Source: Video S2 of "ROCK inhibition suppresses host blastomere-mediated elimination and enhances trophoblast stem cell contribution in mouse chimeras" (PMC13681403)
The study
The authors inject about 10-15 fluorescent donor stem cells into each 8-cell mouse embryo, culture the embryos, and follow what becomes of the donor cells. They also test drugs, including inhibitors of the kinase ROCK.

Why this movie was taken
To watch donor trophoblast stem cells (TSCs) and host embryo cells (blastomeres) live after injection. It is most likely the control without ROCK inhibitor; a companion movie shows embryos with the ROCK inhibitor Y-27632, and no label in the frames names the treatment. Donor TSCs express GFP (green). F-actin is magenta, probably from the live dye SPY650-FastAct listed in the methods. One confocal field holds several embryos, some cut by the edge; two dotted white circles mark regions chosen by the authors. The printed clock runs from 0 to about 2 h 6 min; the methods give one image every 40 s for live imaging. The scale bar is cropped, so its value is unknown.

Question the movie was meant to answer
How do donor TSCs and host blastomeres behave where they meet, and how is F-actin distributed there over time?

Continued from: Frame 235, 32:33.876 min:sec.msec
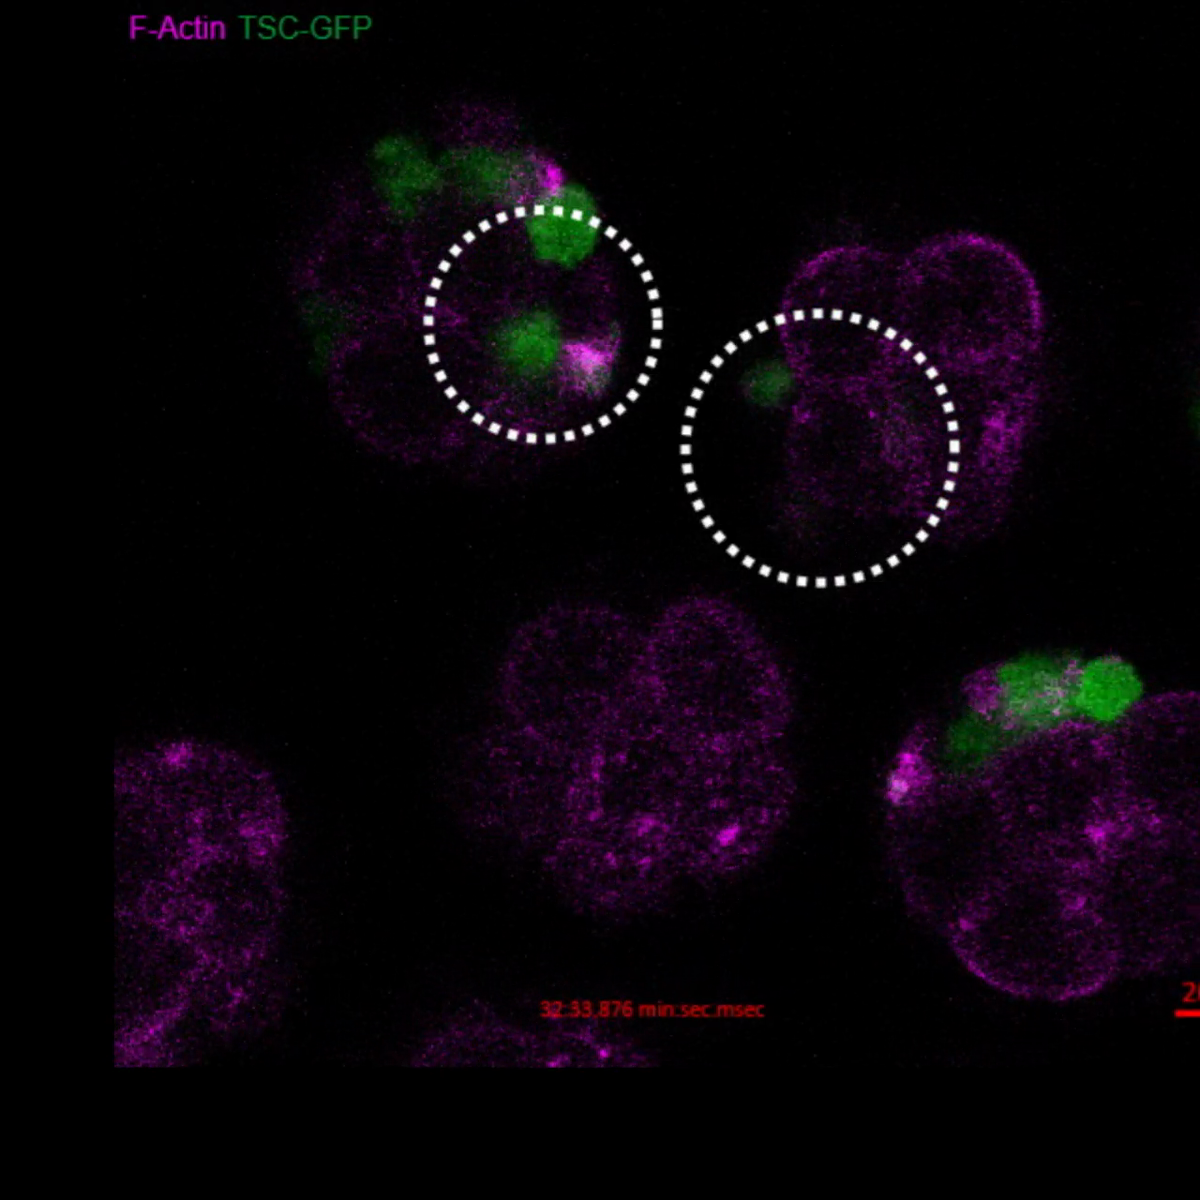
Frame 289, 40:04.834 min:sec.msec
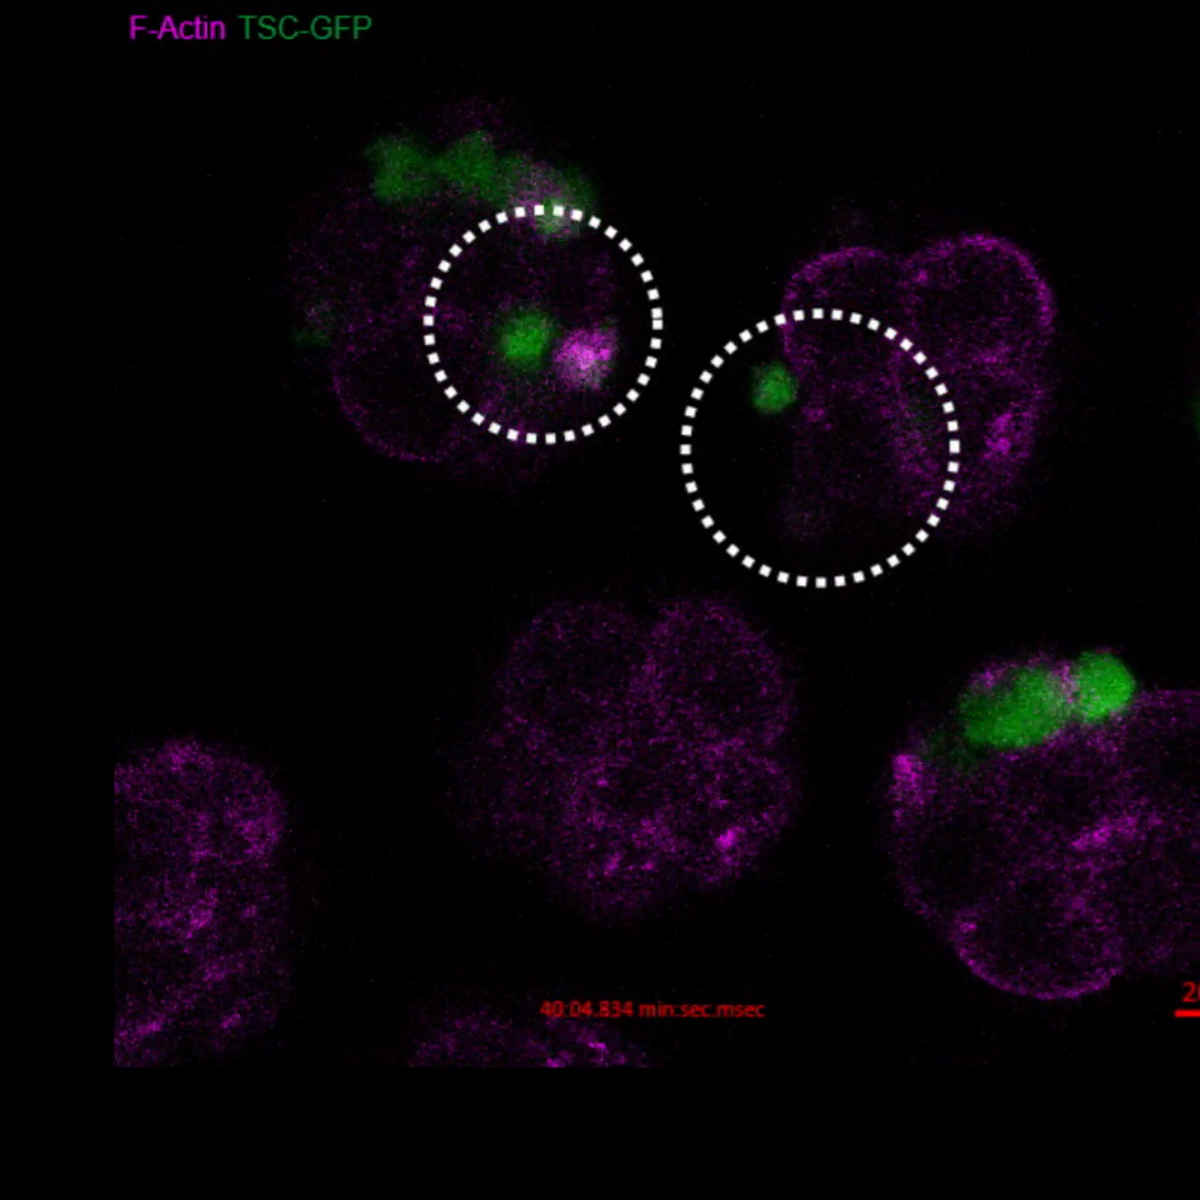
The donor TSCs keep changing their contacts with one another but gain no visible foothold between host blastomeres. In the first circled region, F-actin at the upper TSC's junction with its neighbour sharpens into a crescent at about 33:23, then largely fades by 36:04. The spot I described as persisting was therefore short-lived. The TSC's GFP-positive profile then shrinks and dims, so it may be rolling out of the plane, though contraction is possible. Below, the long-lived F-actin focus spreads into a rounded patch, more like cortex seen face-on than a junction, and its GFP-bright neighbour stays beside it as a separate cell.

On the lower right embryo, the inner TSCs gather into a broad oval, still separated from the round outer TSC by a GFP-poor, F-actin-containing boundary.

The lone TSC fades, then returns bright and sharply round by 40:04. Even in this clearer view it shows no F-actin enrichment toward the host, which weakens the nascent-contact idea. The host embryos stay lobed.

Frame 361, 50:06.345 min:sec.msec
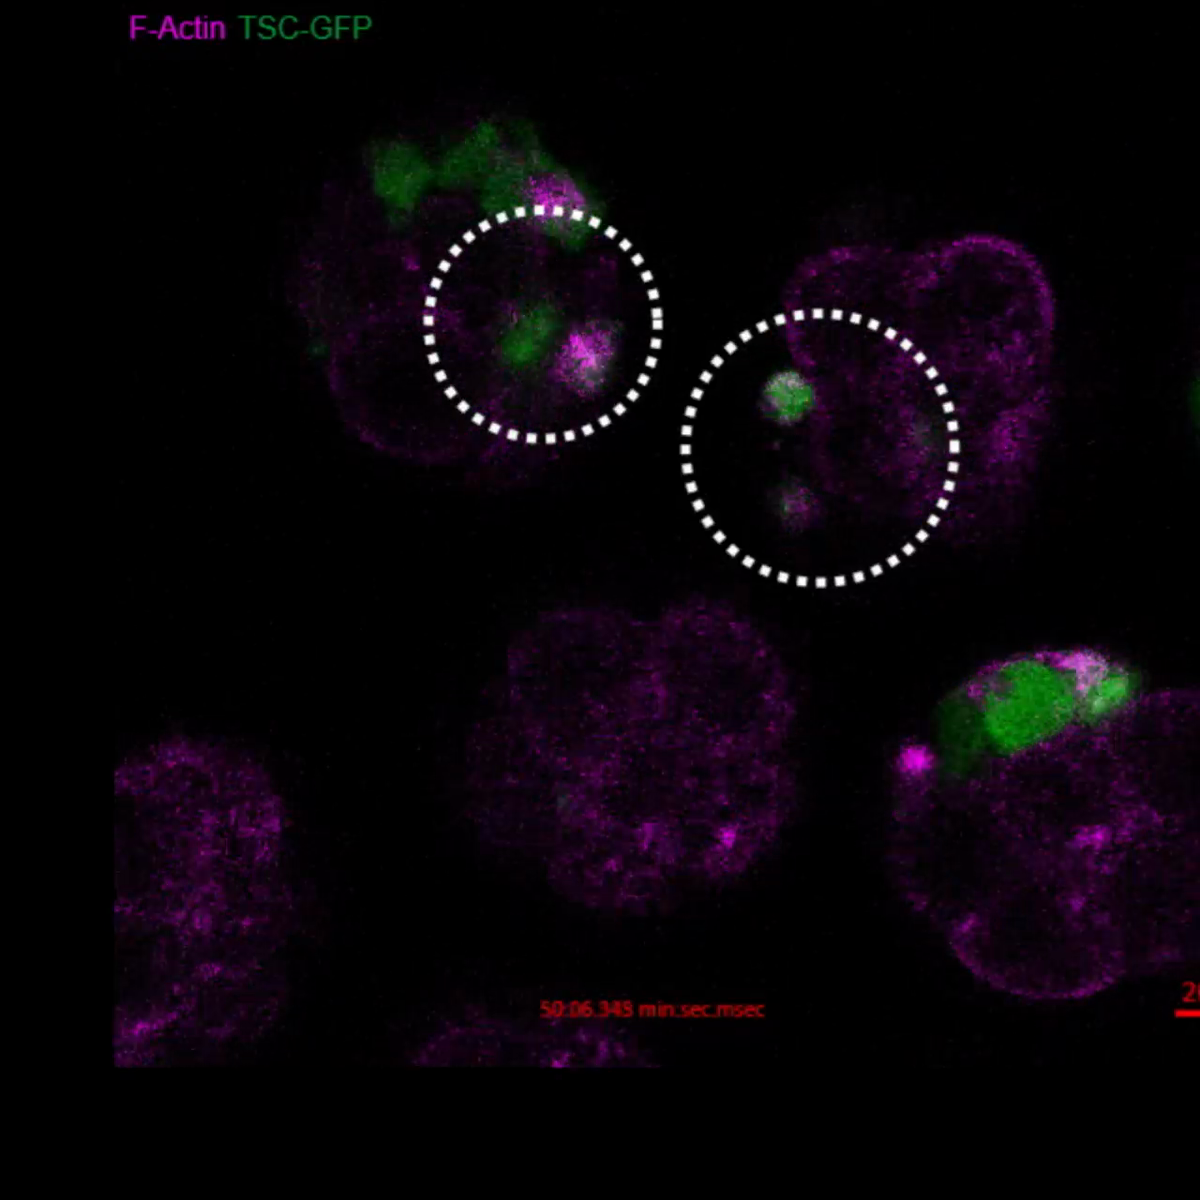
The donor TSCs now concentrate F-actin mainly at free surfaces and TSC-TSC junctions, not along the host. On the lower right embryo, an F-actin-rich cap appears by 41:45 between the inner and outer TSCs and persists to 50:06, while the group becomes a smoother dome and the outer TSC's GFP profile narrows. Contractile cortex could be drawing the donors together, though an actin-rich cell rotating into view, or a host protrusion arching over them, would look similar. A dim TSC becomes clearer at the inner end, and beyond it a diffuse F-actin patch condenses into a round spot at 50:06, perhaps a bleb or fragment.

The lone TSC gains a cortical F-actin rim by 48:26, strongest on its free surface by 50:06, consistent with tension keeping it round. Below it, a small F-actin-positive, weakly GFP-positive body becomes clearer, probably another donor cell or fragment.

In the first circled region, F-actin returns at the upper TSC junction, so its earlier fading was not final. The lower focus now covers about three times its starting area, and the GFP around it has become patchy, as in a blebbing or fragmenting cell. No donor clearly enters a host cleft in this plane.

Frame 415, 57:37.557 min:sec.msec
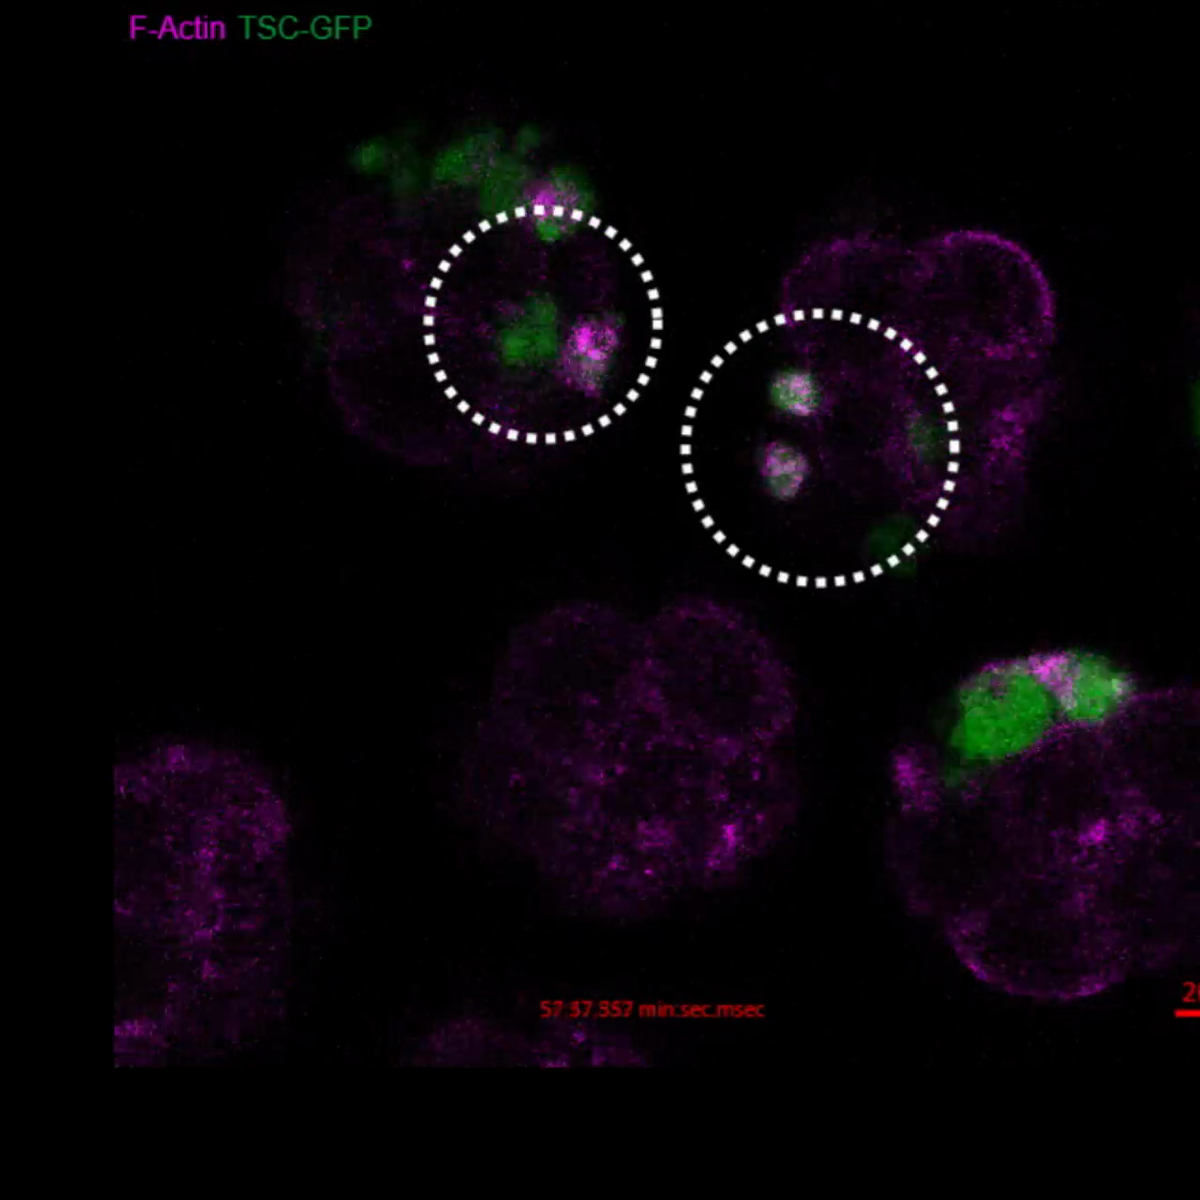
The donor TSCs beside the second circled embryo are drawing closer to each other rather than spreading onto the host. The lower F-actin-positive body brightens in GFP and rounds up as its gap to the lone TSC narrows, mostly after 52:36. Its GFP supports a small donor cell or large donor fragment, and part of the brightening may be movement into the plane. The lone TSC's F-actin becomes more evenly distributed, so the bias I noted did not last. Deeper in the embryo, GFP between blastomeres rises by about two thirds from 50:06 to 56:47 and gains sharper edges, while another dim donor appears at the host's lower margin. The deep one may be a donor held in a cleft that is turning into the plane; one lying above or below is still possible.

On the lower right embryo, the F-actin cap narrows by 57:37 into a wedge between two rounded bright TSCs, as cortical tension resisting a flat junction could produce. The GFP-poor spot nearby disperses, recondenses and loosens again within minutes; blebbing or focal movement is possible, and a host polar body is an alternative to my donor-fragment reading.

In the first region, the F-actin focus persists beyond 57 min. Most hosts remain lobed, but the lower left embryo has lost its early side notch, by compaction or turning.

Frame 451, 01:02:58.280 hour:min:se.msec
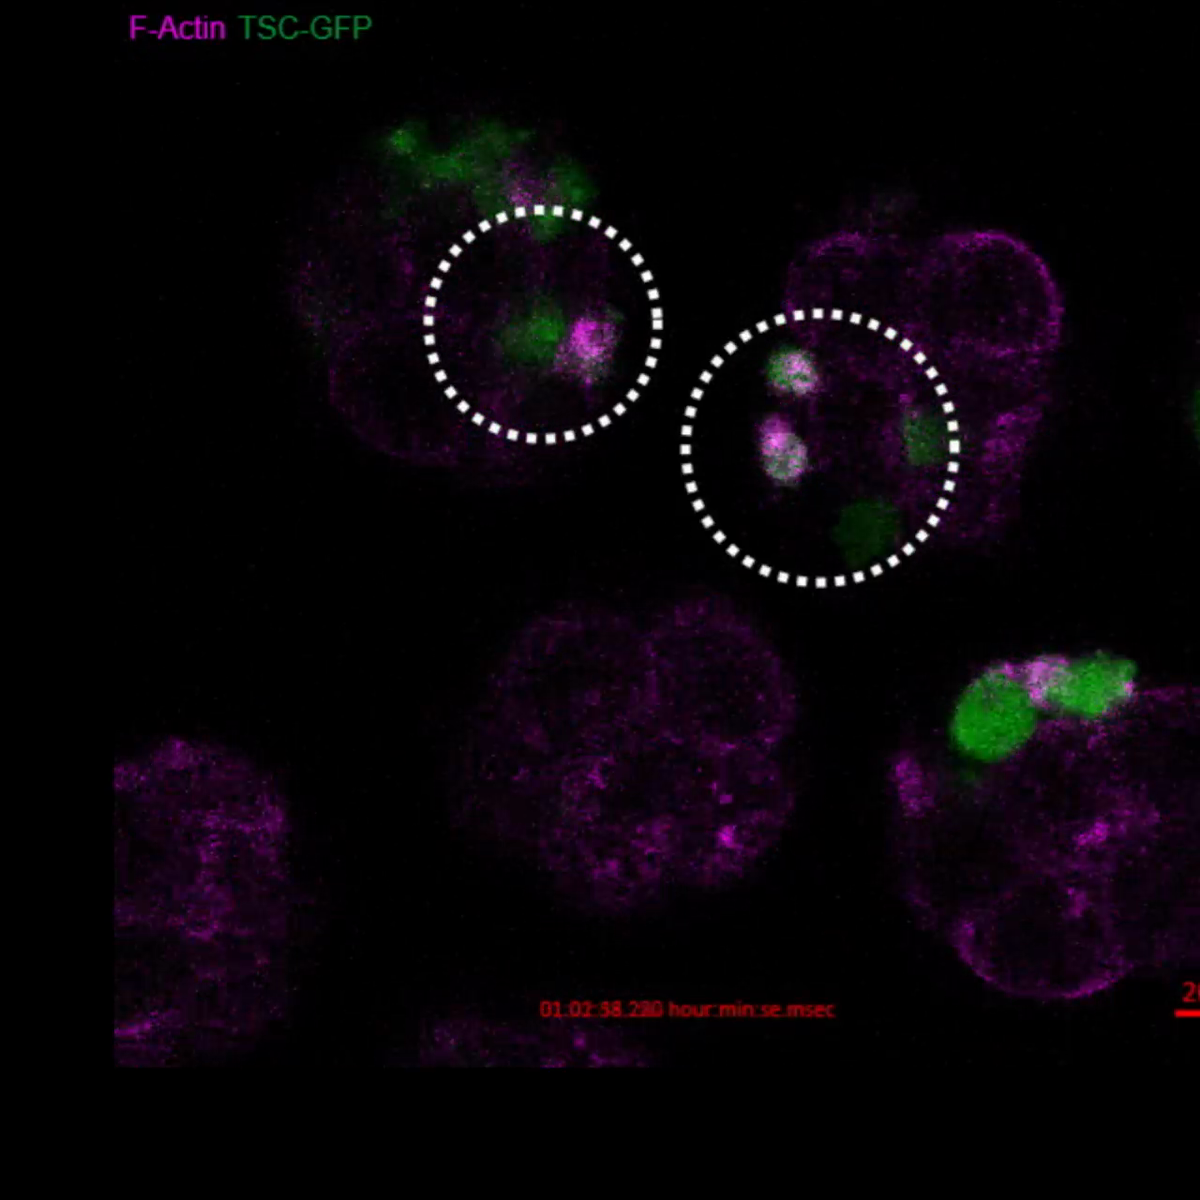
The donor TSCs on the lower right embryo are rounding up individually while staying linked. The inner TSC draws out into a teardrop along the host by about 1:00:08, then retracts its tail into a smooth oval. The F-actin-rich, GFP-poor part between the two bright TSCs broadens, keeping them apart. Cortical tension probably favours rounding over a wide TSC-TSC junction, and the tail again gains no lasting hold on the host.

Around the second circled embryo, the paired small donors shift together while a dim GFP body below moves the opposite way, so the embryo may be turning and carrying its donors. The pair's centres get no closer, so the approach I noted has stalled; the lower donor instead elongates and gathers F-actin on its side facing its partner, perhaps a protrusion, bleb or cortical cap. Within the host outline, the deeper GFP becomes a blunt, sharp-edged body between blastomeres, and host F-actin is now slightly lower inside it than around it. That favours a donor occupying a cleft in this plane over one lying above or below.

In the first region, F-actin fades again at the upper TSC junction, whereas the lower focus has lasted over an hour. Most hosts remain lobed.

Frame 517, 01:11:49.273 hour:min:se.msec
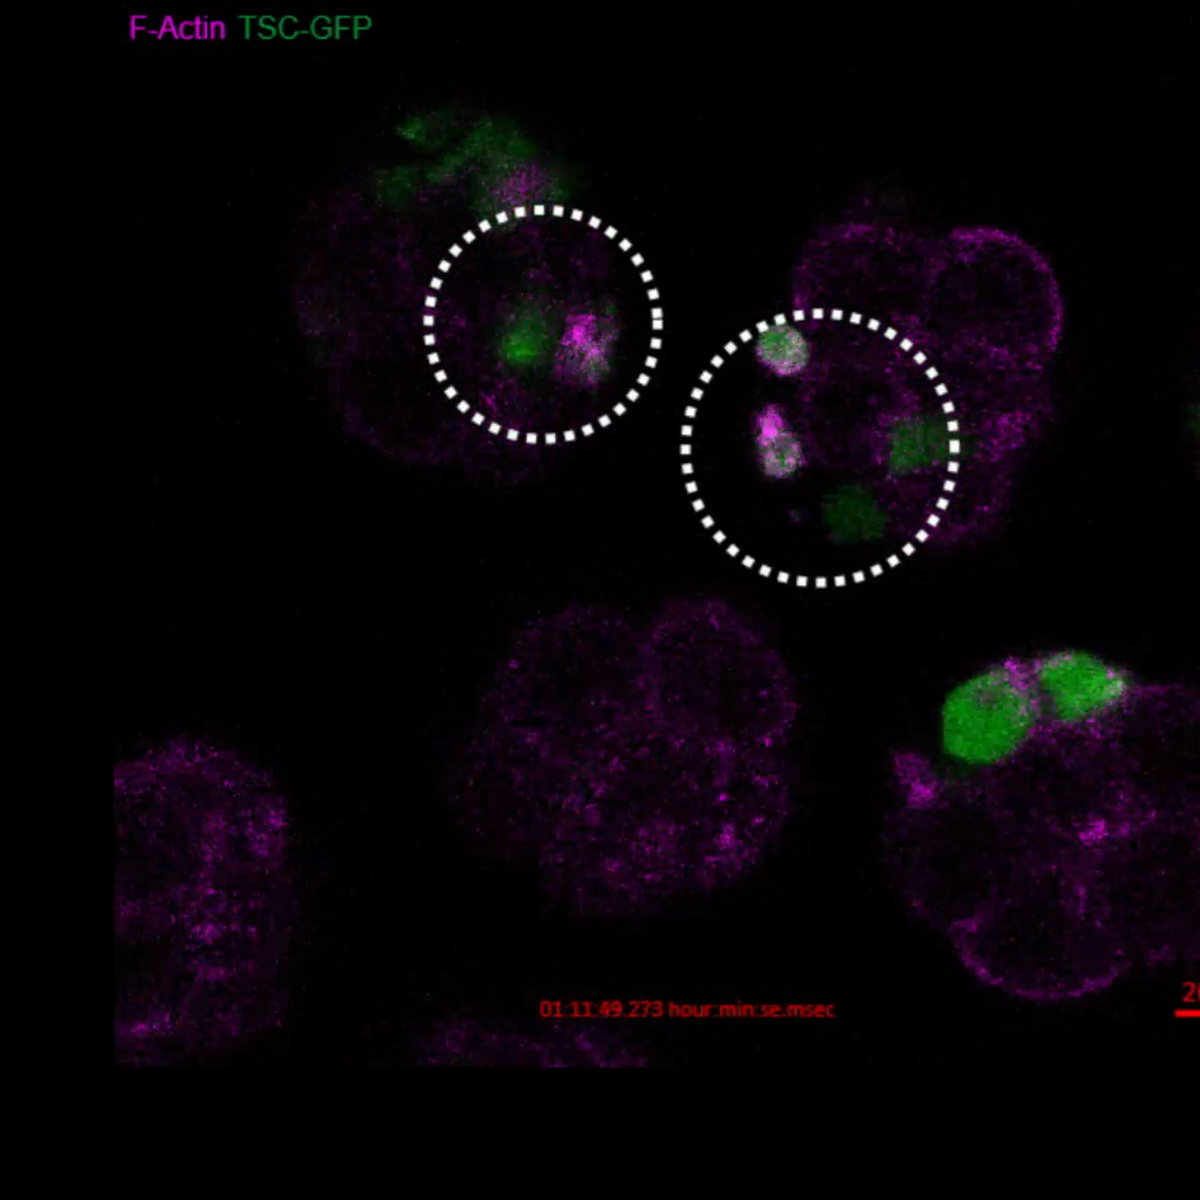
The donor TSCs beside the second circled embryo are separating instead of clustering. The upper one shifts away along the host surface and their gap widens, so the turning of the whole embryo I suggested cannot alone explain their motion. F-actin gathers on its host-facing side around 1:06:49 to 1:08:29, then becomes less lopsided by 1:11:49 as the cell stays round, leaving no lasting actin-rich contact. The lower donor's F-actin-rich, GFP-poor lobe becomes a distinct knob behind a narrow neck. Having lasted about nine minutes, it is probably a stable protrusion or fragment, not a typical short-lived bleb.

Between the blastomeres of the same embryo, the deeper GFP-positive donor keeps enlarging in this plane and tapers toward the interior. F-actin inside it is about a third below the surrounding host signal, so it probably sits in a cleft rather than over a blastomere. Whether it moved in or turned into view is unclear.

On the lower right embryo, the two bright TSCs meet at a thin junction by 1:06:49, but an F-actin-rich wedge parts them again by 1:08:29. Cortical tension may keep reopening this junction, or an actin-rich neighbour may be moving through the plane. In the first region, the F-actin focus persists beside a GFP-bright TSC that becomes more compact.

